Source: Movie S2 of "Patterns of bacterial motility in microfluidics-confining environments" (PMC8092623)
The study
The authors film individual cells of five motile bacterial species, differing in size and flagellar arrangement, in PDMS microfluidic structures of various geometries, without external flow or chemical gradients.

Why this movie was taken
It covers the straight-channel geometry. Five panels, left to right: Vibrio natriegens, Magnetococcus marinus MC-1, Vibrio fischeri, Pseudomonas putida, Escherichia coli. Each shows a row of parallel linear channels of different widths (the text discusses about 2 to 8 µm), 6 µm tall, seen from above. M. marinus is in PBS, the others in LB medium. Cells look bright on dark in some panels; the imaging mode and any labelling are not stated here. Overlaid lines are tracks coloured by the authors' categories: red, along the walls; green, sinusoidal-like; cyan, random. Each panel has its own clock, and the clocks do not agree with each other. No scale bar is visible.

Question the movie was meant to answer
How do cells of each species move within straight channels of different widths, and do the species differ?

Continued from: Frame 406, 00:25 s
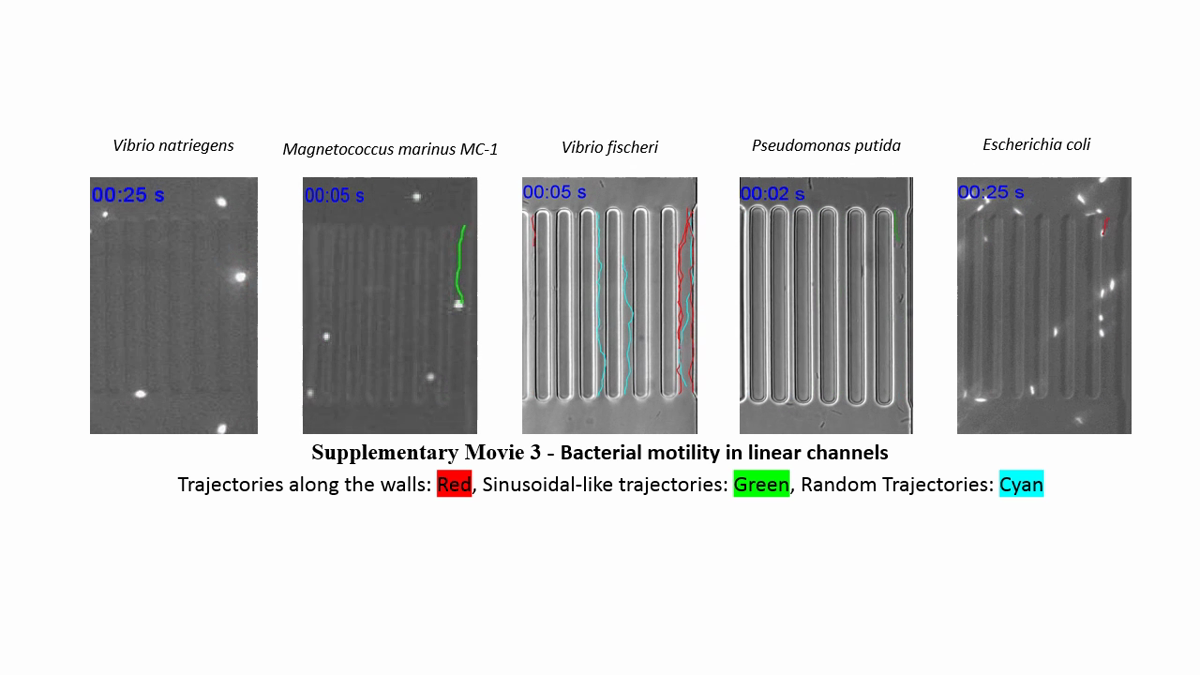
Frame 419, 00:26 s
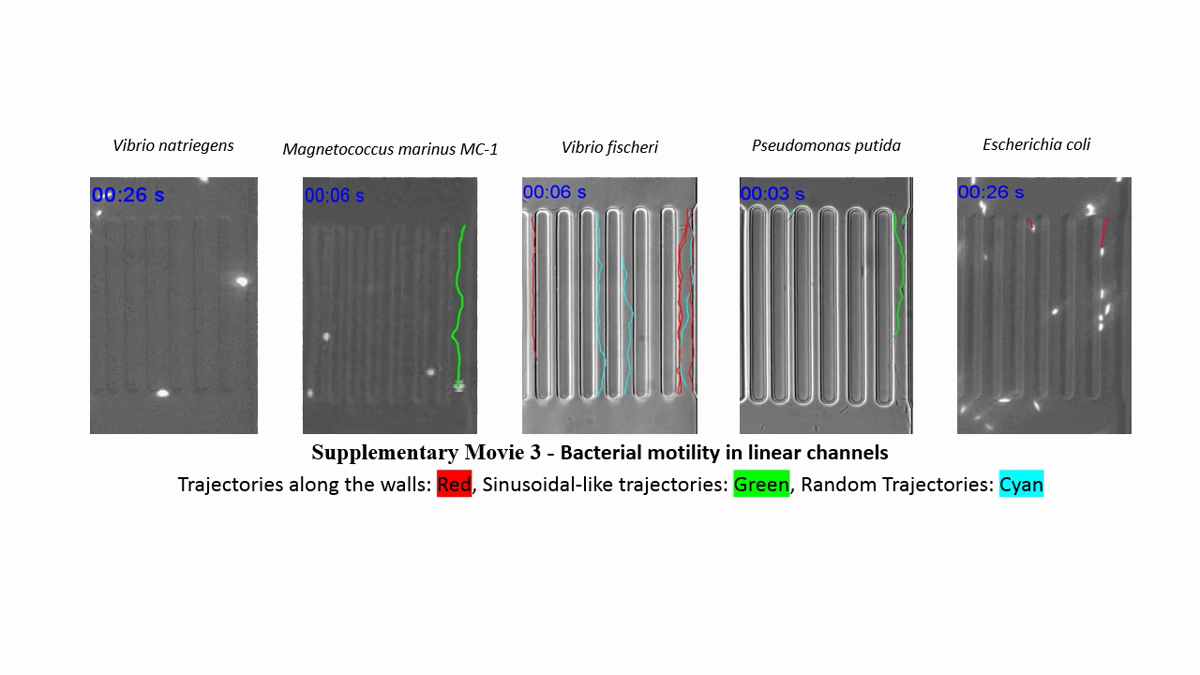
A *V. natriegens* rod swims slowly across the row of channel mouths, broadside to the channels and passing at least one opening without turning in. Entry therefore probably depends on a cell's heading when it reaches a mouth, and the partition ends may even guide it along their edge. The channels hold no moving rod now. The last rods to leave swim on out of view, while the stationary cell shifts only slightly, as expected of a cell attached but free to wobble.

The *E. coli* cell that just entered continues along its wall, gaining just under a tenth of the channel without visible reversal, and a second starts a wall-classed track at another mouth. An untracked cell swims the opposite way in a neighbouring lane, gaining about 12%, so these cells propel themselves rather than drift together. Both new tracks are still too short to show how long wall contact lasts. The other three panels are replaying.

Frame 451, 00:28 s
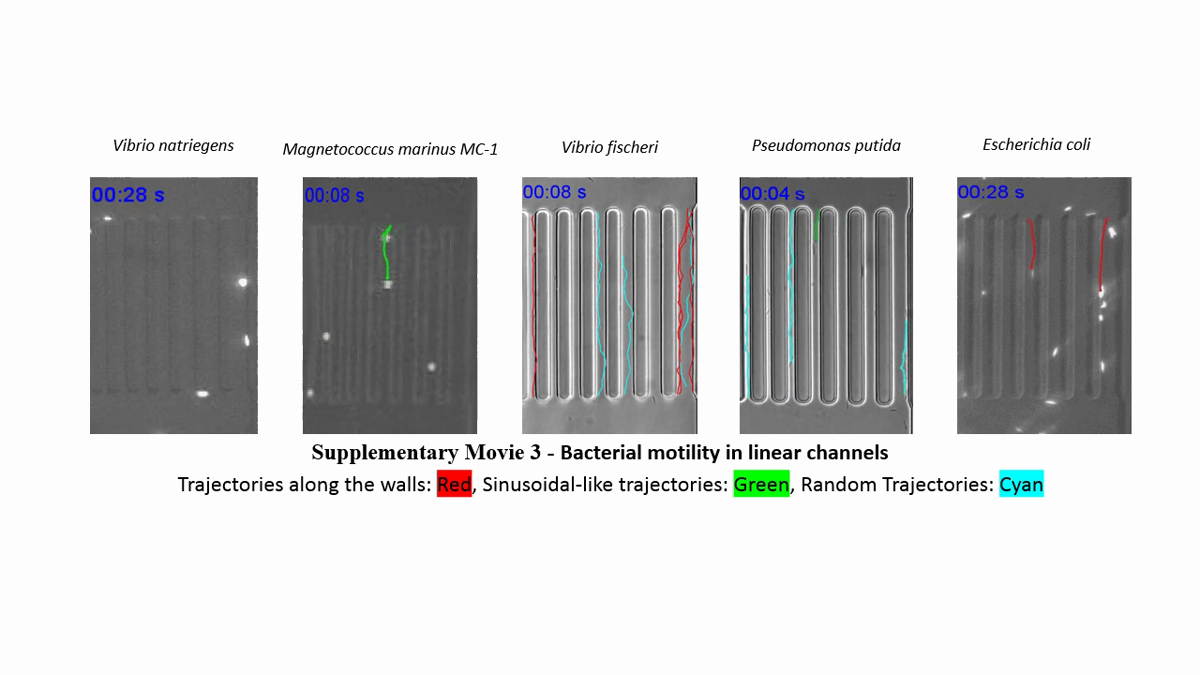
A V. natriegens rod emerges from beside the stationary cell and swims off along the outermost lane at a steady pace, ending about a third of the lane away. The lane had held no free rod, and the bright spot looks irregular just before they separate, while the stationary cell itself stays put. The emerging rod may be the swimmer that vanished there around 18 s. If so, it was held for about 9 s by contact and has reversed, because it leaves toward the end it came from; backing off under reversed flagellar rotation would be a simple way to escape. A rod arriving out of focus or a dividing pair separating remain possible.

The rod crossing the channel mouths continues steadily without turning in, keeping close to the partition ends. This supports my suggestion that those edges guide a cell whose heading does not point into an opening.

Both wall-classed E. coli gain over a fifth of their channels without visible reversal, so wall-following now persists beyond a brief entry. One has reached the cell cluster, and its passage is undecided. The untracked E. coli in the neighbouring lane has instead turned around and gone back nearly a quarter of the channel, so runs in both directions occur side by side. The other panels are replaying.

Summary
Each bacterium drives itself with rotating flagella, while channel walls restrict its sideways movement and probably help hold its heading. Two-way traffic by 3 s rules out bulk flow as the main transport. Early on (1-6 s), *P. putida* weaves or wanders through channels, *V. fischeri* follows walls or takes "random" paths, and *M. marinus* crosses whole channels quickly. *V. natriegens* rods keep nearly straight wall courses. Two meet head-on at about 10 s and apparently pass without pausing; the slower leaves at 19 s and veers as the wall ends. From 20 to 25 s, others pass one another and a bright cell that crept most of the way along the lane before coming to rest. *M. marinus* cells differ in pace and swing width within shared channels (6-15 s). *E. coli* tracks are random-class at first, then wall-class from 8 s. The drawn tracks show mostly one-way runs, but many cells turn back inside channels, mostly untracked: *M. marinus* after contact (1-2, 12 s), *P. putida* (2-3 s), *V. fischeri* repeatedly (to 8 s), *E. coli* (4, 8-15, 26-28 s) and perhaps one *V. natriegens* rod (18-27 s). The later *V. fischeri*, *P. putida* and *M. marinus* footage replays earlier events.

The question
The movie answers this partly. Tracked *V. natriegens* cells all follow walls (6, 13, 20 s), and tracked *M. marinus* cells are all sinusoidal (6, 13, 28 s). *V. fischeri* shows wall and random tracks (6 s), *P. putida* sinusoidal and random ones (6, 13 s), and *E. coli* random tracks (6 s), then wall ones (13-28 s). Turning back inside a channel seems commonest in *V. fischeri* and rarest in *V. natriegens*, but the numbers are small. The effect of width remains unresolved: channel widths cannot be read, and *P. putida* and *M. marinus* cells vary within one channel. Few cells were tracked, and one *V. fischeri* track stops just where its cell turns, so the overlay understates reversals. Replays add no new cells. Media also differ for *M. marinus*.

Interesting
First, opposing *V. natriegens* rods seem to sidestep and pass with little or no delay (8-13 and 20-25 s). Sustained thrust may prevent jams in narrow spaces. I am fairly confident about passing, less so about identities; two-colour labelled strains filmed faster would separate passing from mutual reversal.

Second, *M. marinus* cells sharing a channel differ about twofold in speed (6, 10-11 s), and one cell that slowed to about a third kept that pace into open fluid (4-6 s). Flagellar output probably varies between individuals and within one cell, although swimming height could contribute. Repeatedly tracking the same cells in three dimensions, with flagella labelled, would test it.

Third, two *M. marinus* cells turned back after touching the same slow neighbour near a mouth (1-2, 12 s), and a lone *E. coli* changed direction several times within one channel (8-15 s). Contact probably prompted the first, and motor switching the second. The turns are clear, the causes are not; comparing turn rates in empty and occupied channels, with flagella labelled, would separate them.

